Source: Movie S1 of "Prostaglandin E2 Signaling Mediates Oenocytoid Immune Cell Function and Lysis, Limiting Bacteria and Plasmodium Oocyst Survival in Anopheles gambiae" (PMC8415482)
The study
The authors study a PGE2 receptor in the malaria mosquito Anopheles gambiae and test what PGE2 does to immune cells in the hemolymph (hemocytes), including oenocytoids and granulocytes, and to mosquito immunity.

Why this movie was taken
It is the vehicle control for ex vivo treatment of hemocytes with 2 µM PGE2. Hemolymph was perfused from naïve (uninjected, 3-4 day old) female or unspecified-sex adult mosquitoes in 1xPBS, placed on a slide, and mixed with an equal volume of control solution (0.4% ethanol in 1xPBS according to the methods; the movie label says 1xPBS). A coverslip was sealed on and a selected oenocytoid was filmed on a Nikon 50i microscope. Single panel; the images look like unstained transmitted light, with no fluorescent marker. The opening title names a perfused oenocytoid; the other small objects in the field are not identified. Recording lasted one hour, and the movie was cropped and sped up. The printed clock runs from 00:40:00 to about 00:47:30 (read as h:min:s). Scale bar 10 µm.

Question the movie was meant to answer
What, if anything, happens to the form of an oenocytoid over this period in the control solution?

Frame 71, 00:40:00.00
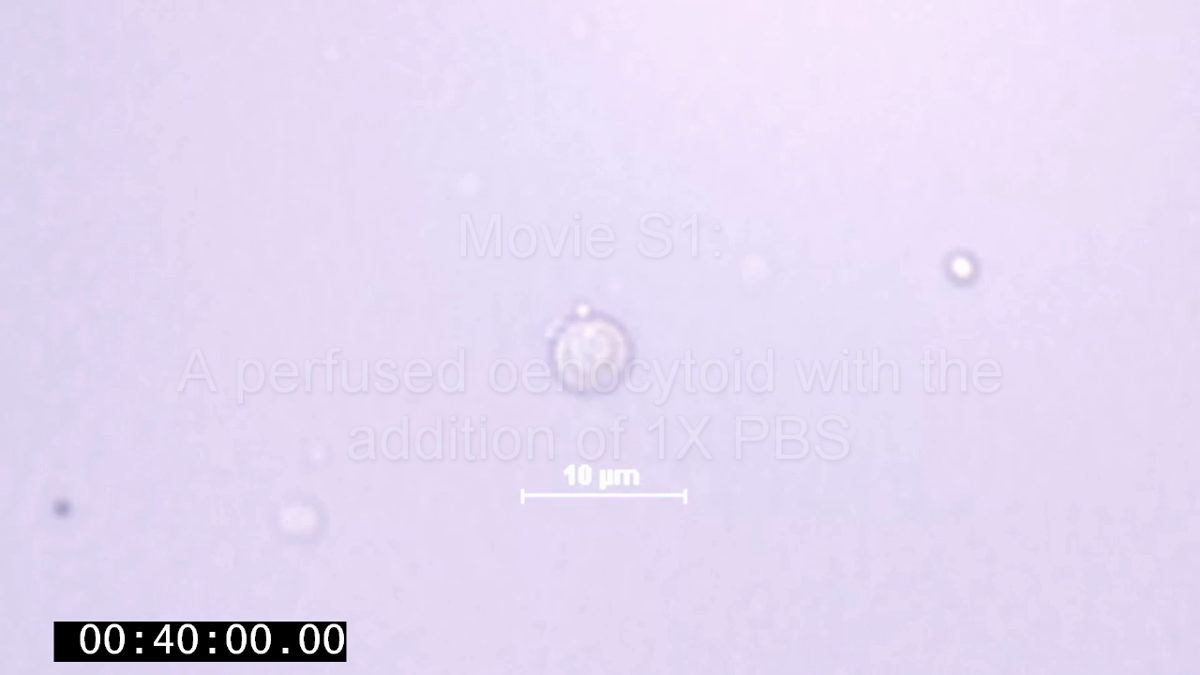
The filmed cell is an oenocytoid, a hemocyte that normally circulates in mosquito hemolymph. From other work, oenocytoids are round, poorly adhesive and non-phagocytic, and they make prophenoloxidase, the enzyme precursor that drives melanin formation at wounds and on pathogens. Because this enzyme lacks a classical secretion signal, insect oenocytoids are thought to release it largely by rupturing. In the moth Spodoptera, PGE2 acting through its receptor triggers that lysis. The experiment therefore asks whether PGE2 does something similar in Anopheles, and this control tests whether a cell removed from the body, diluted in saline and kept under a coverslip would break down anyway.

At 40 minutes on the clock, the oenocytoid appears intact: it has a smooth, nearly circular outline about 5 µm across, with a continuous border and faintly granular contents, and it has not spread on the glass. That fits a cell still holding its volume, though unstained light cannot prove membrane integrity. One small refractile bead and a fainter cluster sit against one side of its surface. They could be small membrane blebs, shed vesicles or attached hemolymph particles; whether they grow, detach or stay put should help distinguish these. The scattered smaller bodies remain unidentified.

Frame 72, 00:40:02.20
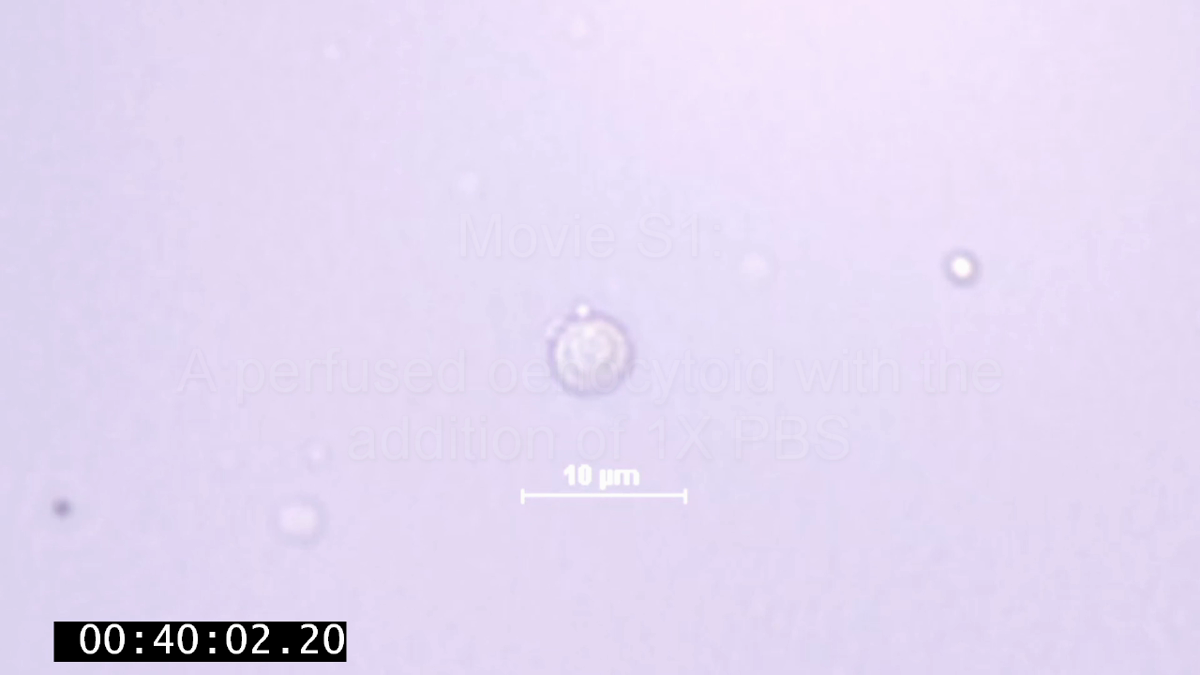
The oenocytoid holds its form over these two seconds. Its border stays continuous and round, its diameter is still about 5 µm, and no blister or leak of contents appears. The slight differences in its interior coincide with the fading title, so they are not evidence that organelles moved.

The small bead and fainter cluster keep their places against the cell surface. A free particle of that size in saline would be expected to wander a micron or more in this time, so the bead is probably held by the cell membrane or by the glass. That makes a chance passer-by less likely but does not separate a bleb from adhering debris. The cell also barely drifts, so it may be resting lightly on the glass without spreading. The interval is too short to show whether it resists slow swelling or lysis.

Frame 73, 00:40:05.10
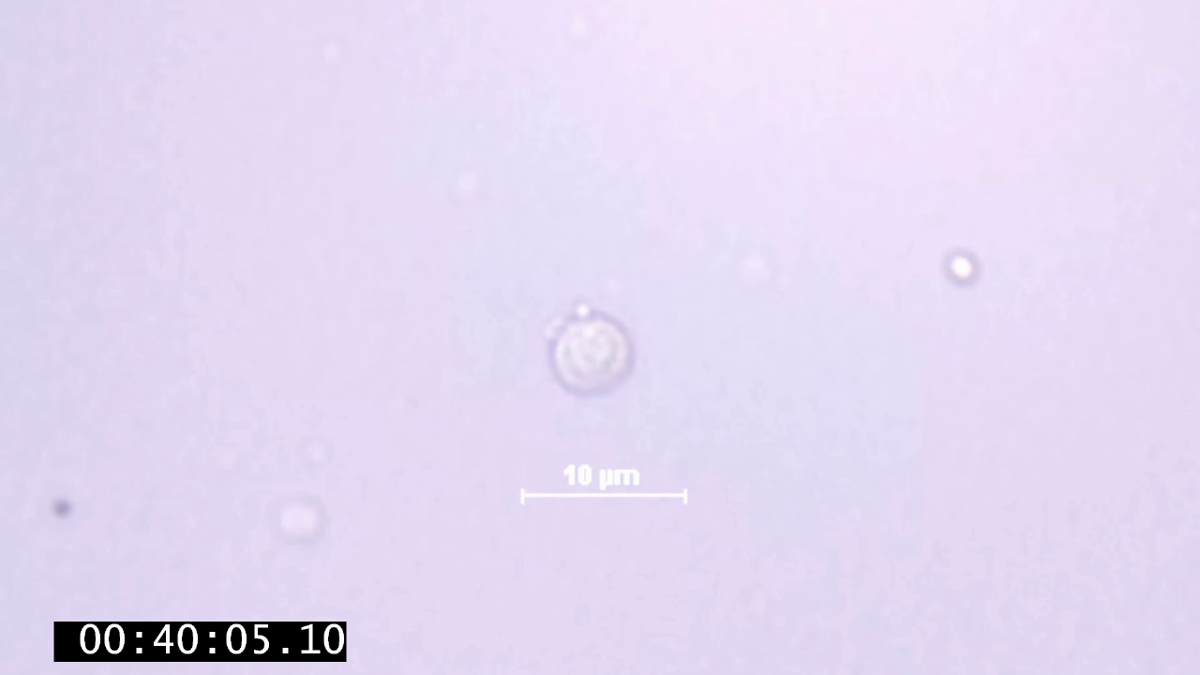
The oenocytoid does not visibly change over these three seconds. It remains round and about 5 µm across with an unbroken border, so there is no sign of swelling, blebbing or loss of contents. The bead and the fainter cluster also stay at the same places on its surface without growing, which again suggests they are held there but does not show whether they are membrane or debris.

With the title gone, the cell's interior is easier to read: a paler central area is partly ringed by a darker curved band. This could be the nucleus with cytoplasm around it, since oenocytoids in other insects typically have a rounded nucleus in fairly even cytoplasm. However, a spherical cell slightly out of focus can also produce such rings, and no nuclear stain is present to decide. The contents still contrast with the saline, as expected if the cell has not emptied.

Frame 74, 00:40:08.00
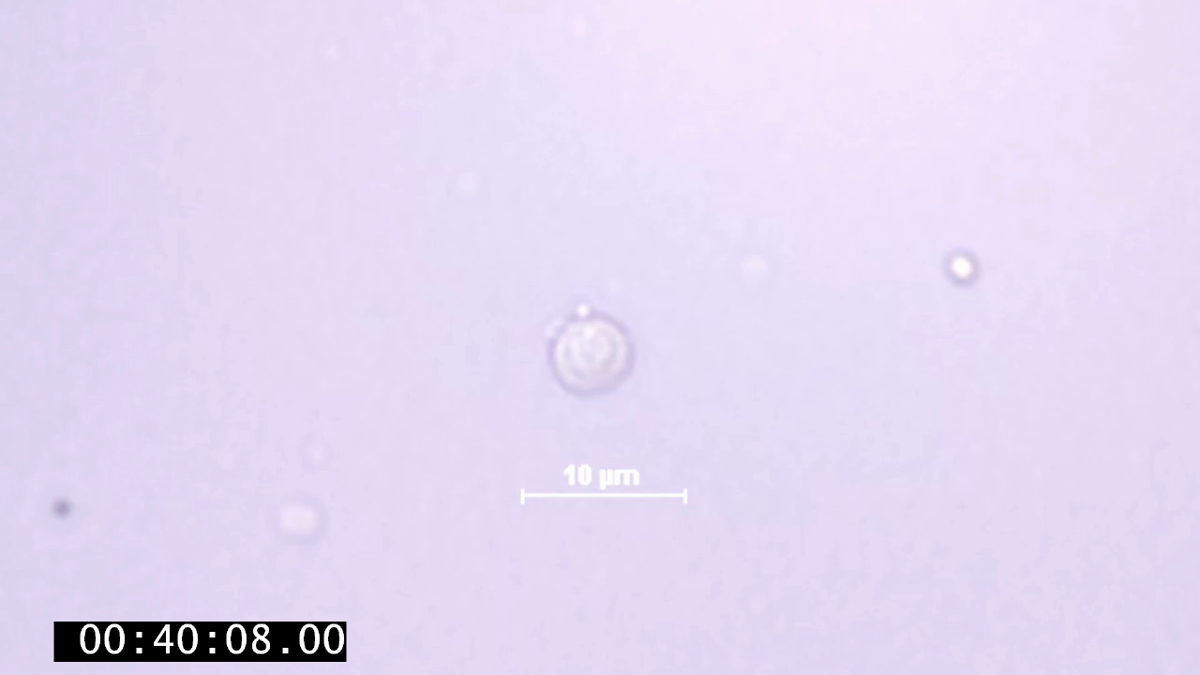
The oenocytoid keeps its form over these three seconds: it stays round, about 5 µm across and unspread, with an unbroken border and contents that still contrast with the saline. There is no sign of lysis. The inner ring looks slightly different, but only by about as much as image noise and compression could produce, so this does not show organelle movement or settle whether the ring is a nucleus.

The bead and fainter cluster also hold their places and size. The unidentified bodies well away from the cell are equally still, including blurred ones at other depths, so many of them probably rest on or stick to a glass surface. Bodies held on glass cannot report whether the fluid between them is moving. This tempers the earlier reading: the bead's stillness alone is weak evidence that the oenocytoid's membrane holds it.

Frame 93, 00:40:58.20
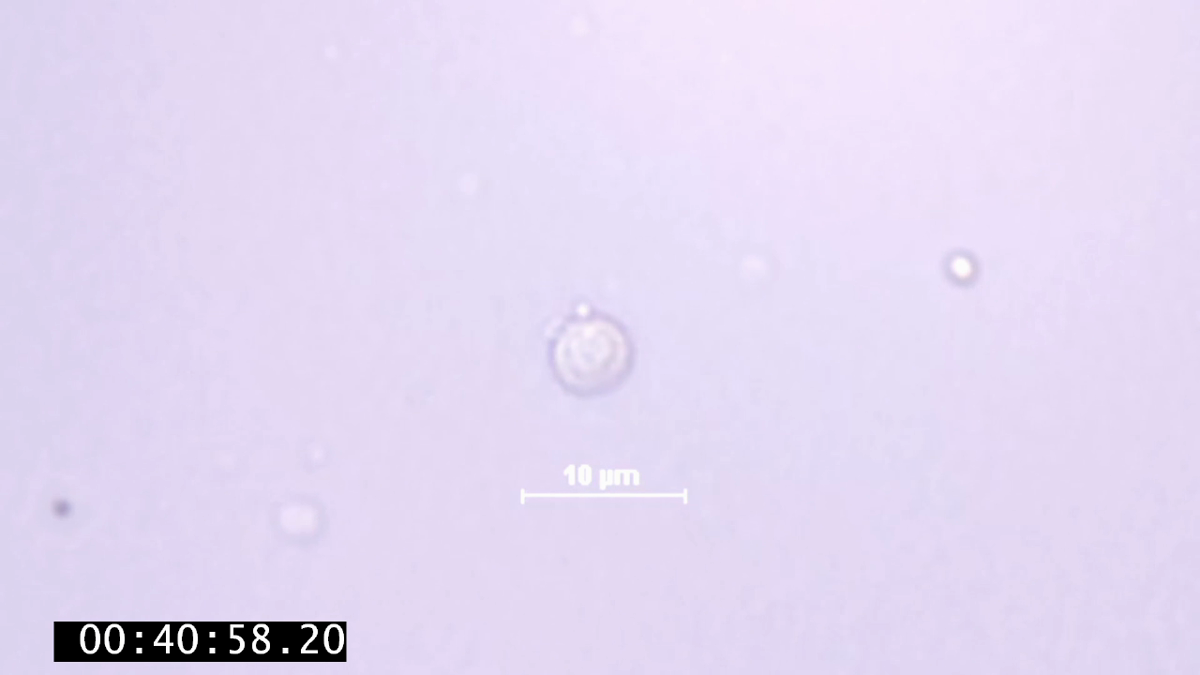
The oenocytoid keeps its shape and volume over these 50 seconds. Its border stays round and unbroken and its diameter, about 5 µm, is steady to within about 1%, which limits any volume change to roughly 3%. Water crosses the membrane of a cell this small within seconds to minutes, so the cell is neither taking up nor losing water at a rate that would soon burst or collapse it. That shows a stable volume now. If the clock counts from mounting, any adjustment to the saline would probably have finished before minute 40, so this says little about whether the saline matches hemolymph.

The bead and fainter cluster neither grow nor detach. An actively expanding bleb, driven by cytoplasm pushing the membrane off its actin cortex, usually enlarges and retracts within about a minute, so that reading is now less likely; a stalled bleb or attached debris still fits. The inner rings look slightly softer, but a small focus change could explain this, so it is not evidence of internal rearrangement.

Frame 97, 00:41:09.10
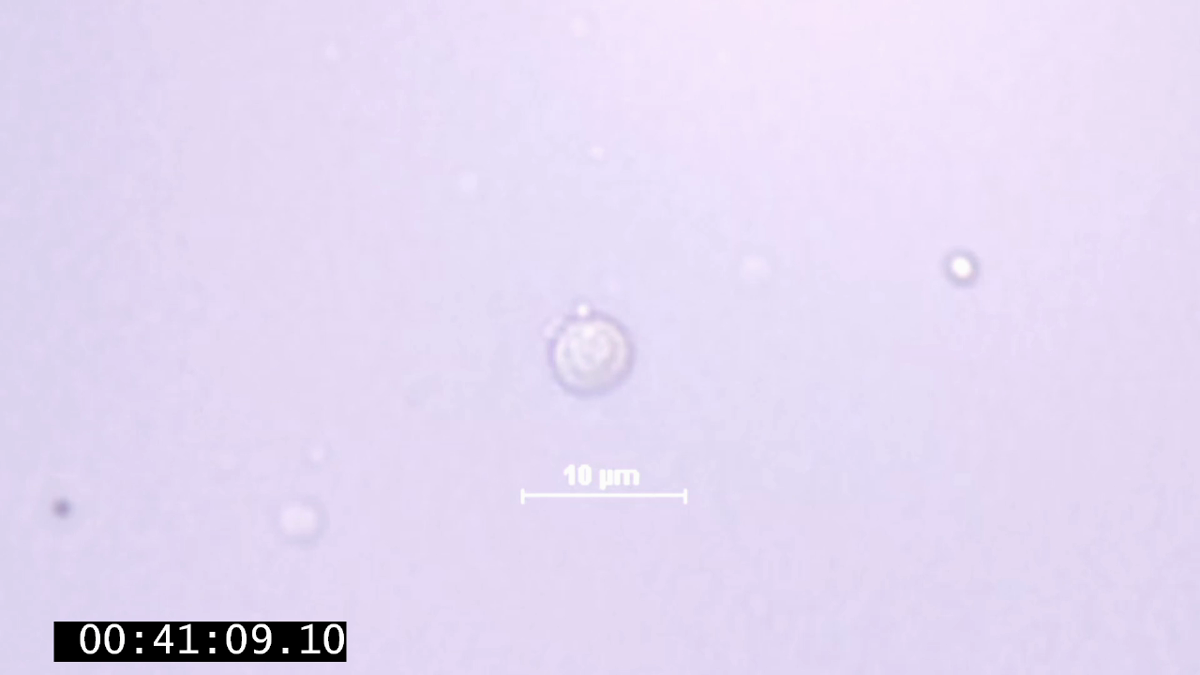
The oenocytoid holds its volume and form through these 11 seconds. Its border stays round and unbroken, about 5 µm across, and its contents still contrast with the saline, so there is no sign of lysis or spreading. The bead and fainter cluster keep their size and places on its surface.

What is new is that free particles come into view in the saline. One tiny body, roughly 10 µm from the cell's border at the end, was faint about three seconds before and has since shifted by roughly 2 µm. A second, fainter and out of focus, moves about 3.5 µm nearer the cell from another part of the open saline. Single steps of this size fit either thermal (Brownian) motion of submicron particles or a slow drift of the fluid. Neither body was seen leaving the oenocytoid, so neither is evidence of a shed vesicle or released contents.

Their movement shows that some small particles in this fluid are free to move, which makes it more likely that the bead is held in place, by the cell or the glass. It still does not say whether the bead is membrane or debris.

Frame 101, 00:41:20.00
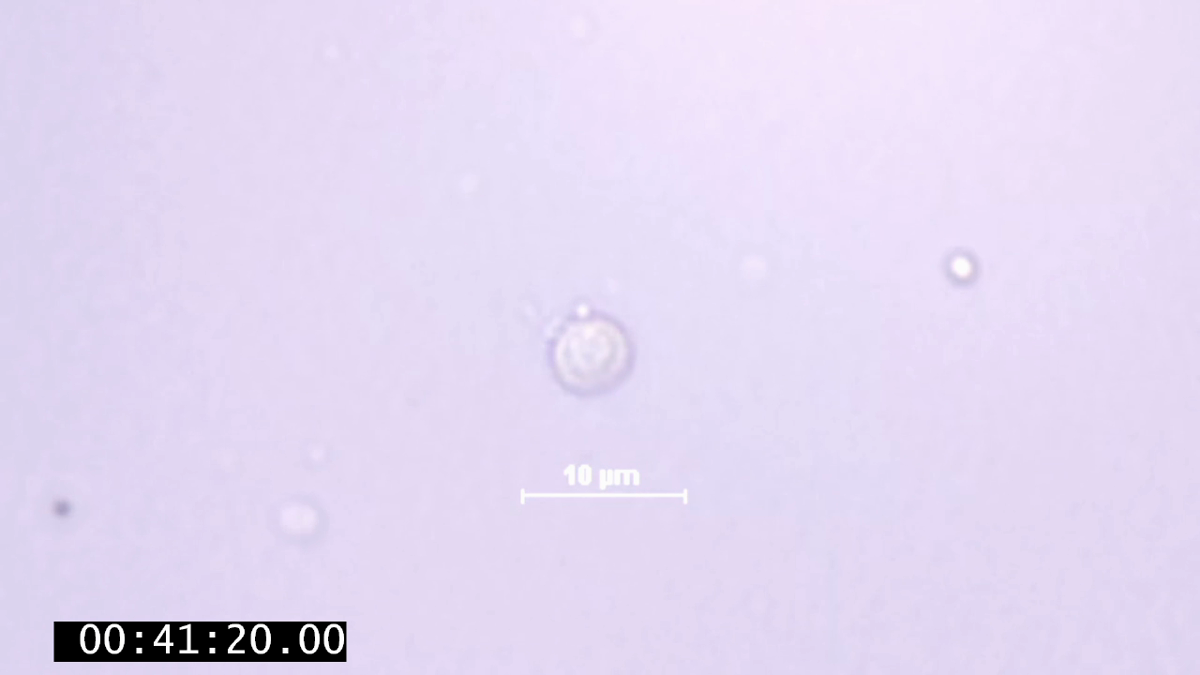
The oenocytoid keeps its form over these 11 seconds while two small free bodies in the saline pass close to it. The cell stays round, about 5 µm across and unspread, with an unbroken border and no sign of lysis. The bead and fainter cluster also stay in place without growing.

The body seen earlier covers about 10 µm and ends roughly 2 µm from the cell's border, near the cluster. It came from the open saline, so the oenocytoid probably did not shed it. The second, out-of-focus body passes the opposite flank, about 1 µm from the border in projection though probably at another depth, and continues beyond the cell. Both head broadly the same way at about 1 µm per second. Thermal motion alone would not line up two particles, so slow drift of the fluid past the cell is the better reading, although swimming microbes could also take such paths. If the fluid is drifting, the still cell and the still bodies are being held against it.

No contact is visible, and attraction to the cell cannot be inferred.

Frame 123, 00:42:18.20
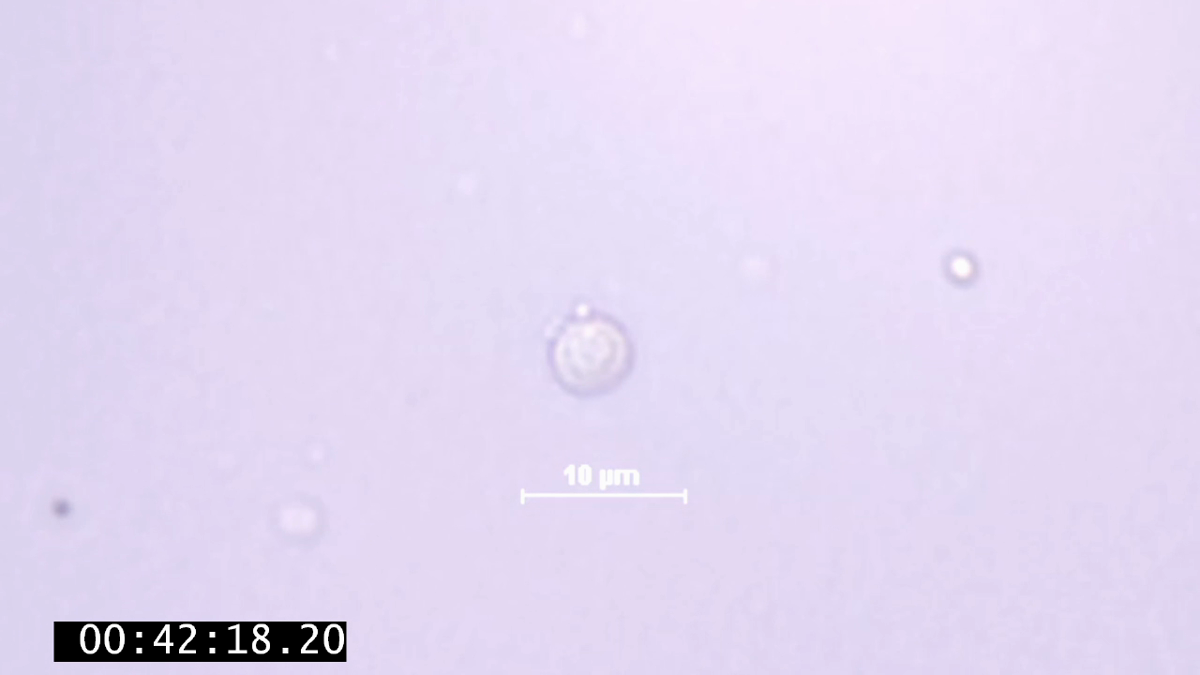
The oenocytoid holds its form for another 58 seconds while a free body brushes close past it and moves on. The body slides round the cluster side of the cell and lingers for about eight seconds roughly 1 µm from the border, jittering by about a micron. It then leaves on the far side and is about 11 µm from the cell by 00:41:46. It did not stick for long and was not engulfed, though a brief touch cannot be excluded. Its jitter and departure are what a free particle carried in slowly drifting fluid would show. That fits a non-phagocytic oenocytoid, but one passing particle, possibly at another depth, is weak evidence.

The cluster gains no particle from this encounter, so nothing here supports the idea that it grows by catching debris. The bead and cluster keep their size and places, which fits a stable attachment or a stalled bleb better than active blebbing.

The cell itself stays round and unspread, about 5 µm across, with an unbroken border and contents that still contrast with the saline. That makes more than two minutes of filming without visible swelling, blebbing or lysis, so it is at a stable volume, whether passively or by active ion pumping.

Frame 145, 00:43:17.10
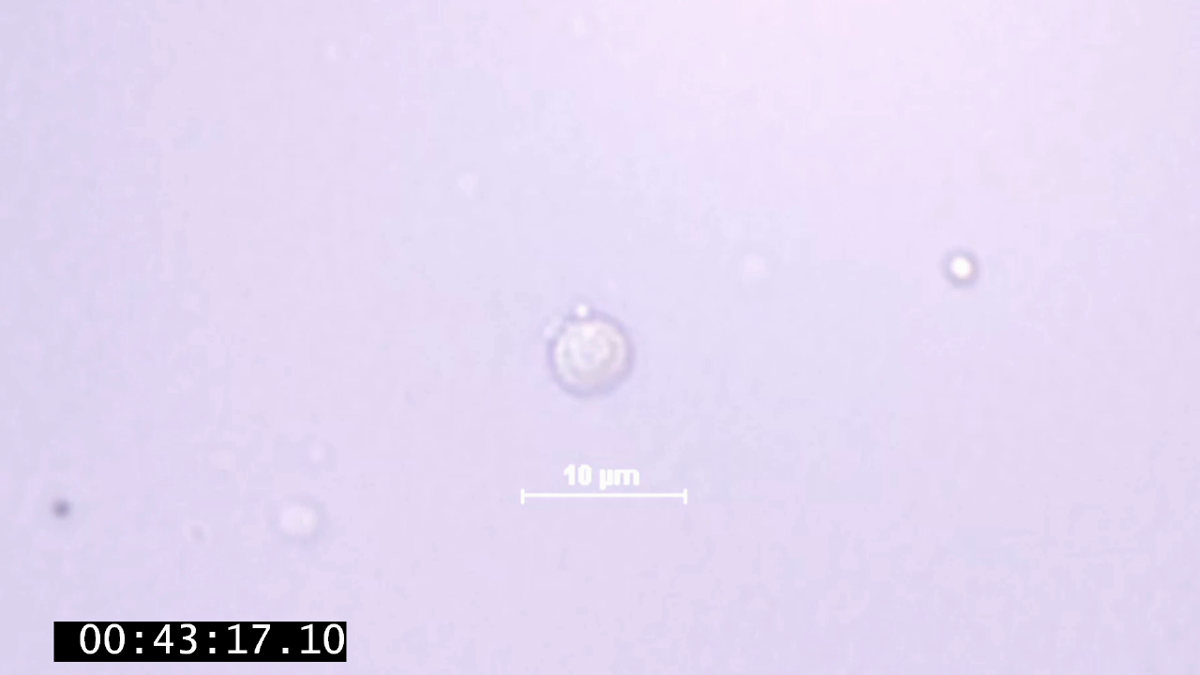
The oenocytoid again keeps its form, now more than three minutes into filming. It stays round and unspread, with an unbroken border, contents that still contrast with the saline, and the bead and cluster unchanged. Lysis that empties a cell would be expected to make it fade or collapse, and neither happens, although a slow leak of small molecules would not show.

From about 00:42:42 a tiny free body crosses the field on a nearly straight path. It passes about 4 µm from the cell's border, going in and out of focus, and has travelled about 46 µm by the end of this interval. At about 1.3 µm per second in one direction, it outruns what thermal motion would give even a submicron particle, so the fluid is probably drifting slowly past the cell; a swimming microbe is the alternative. It comes from the open saline and does not stick to the cell.

One caution on identity: at about 5 µm by the scale bar, this cell is smaller than the 8 to 15 µm given for *Anopheles gambiae* oenocytoids and at the lower end of the 5 to 7 µm given for prohemocytes (PMC10799387). The identification therefore rests on the authors' label, since nothing here marks cell type independently.

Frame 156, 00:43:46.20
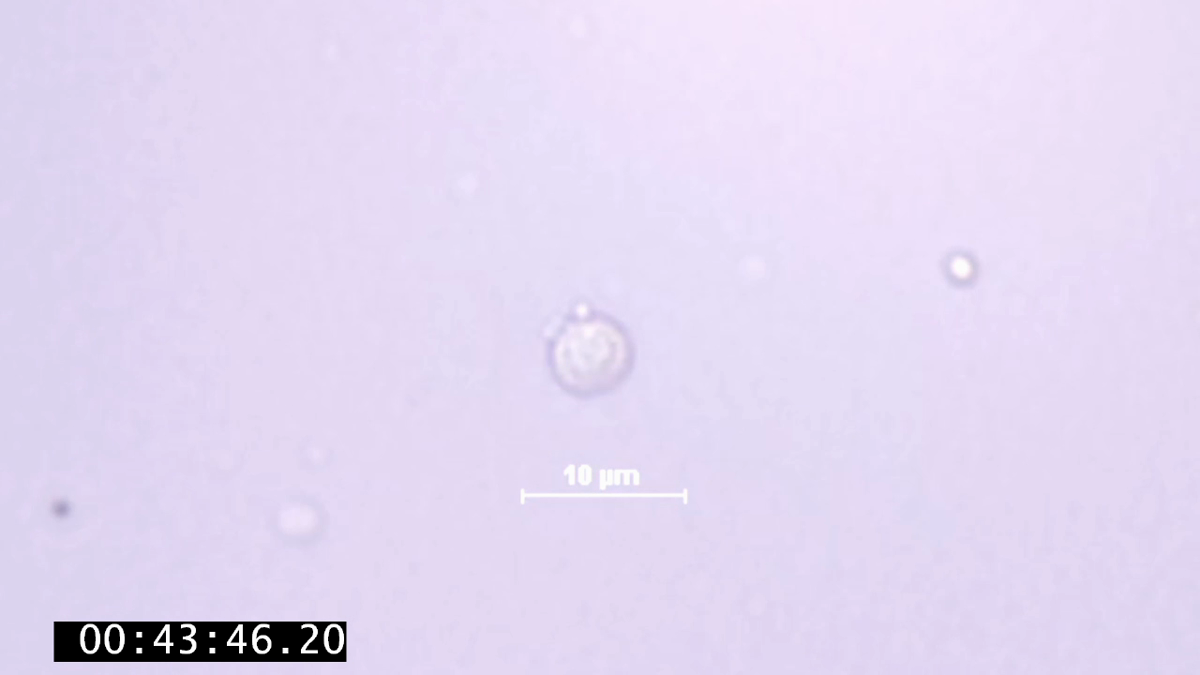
The oenocytoid does not visibly change over these 29 seconds. It stays round, unspread and about 5 µm across, with an unbroken border, and the bead and cluster on its surface neither grow nor detach. The small differences in its inner rings are no larger than the flicker between neighbouring moments. Nothing is seen leaving the cell or sticking to it.

The lack of spreading now says something about cell type. In other work, mosquito granulocytes flatten on glass within minutes, so a cell still round after more than 43 minutes on the clock is unlikely to be a healthy granulocyte. That fits an oenocytoid, but a poorly adhesive prohemocyte would also stay round.

Stillness is also not proof of life: a cell that died without bursting could keep this outline, and no viability dye is present. The safe reading is that the cell has not lysed in the control solution.

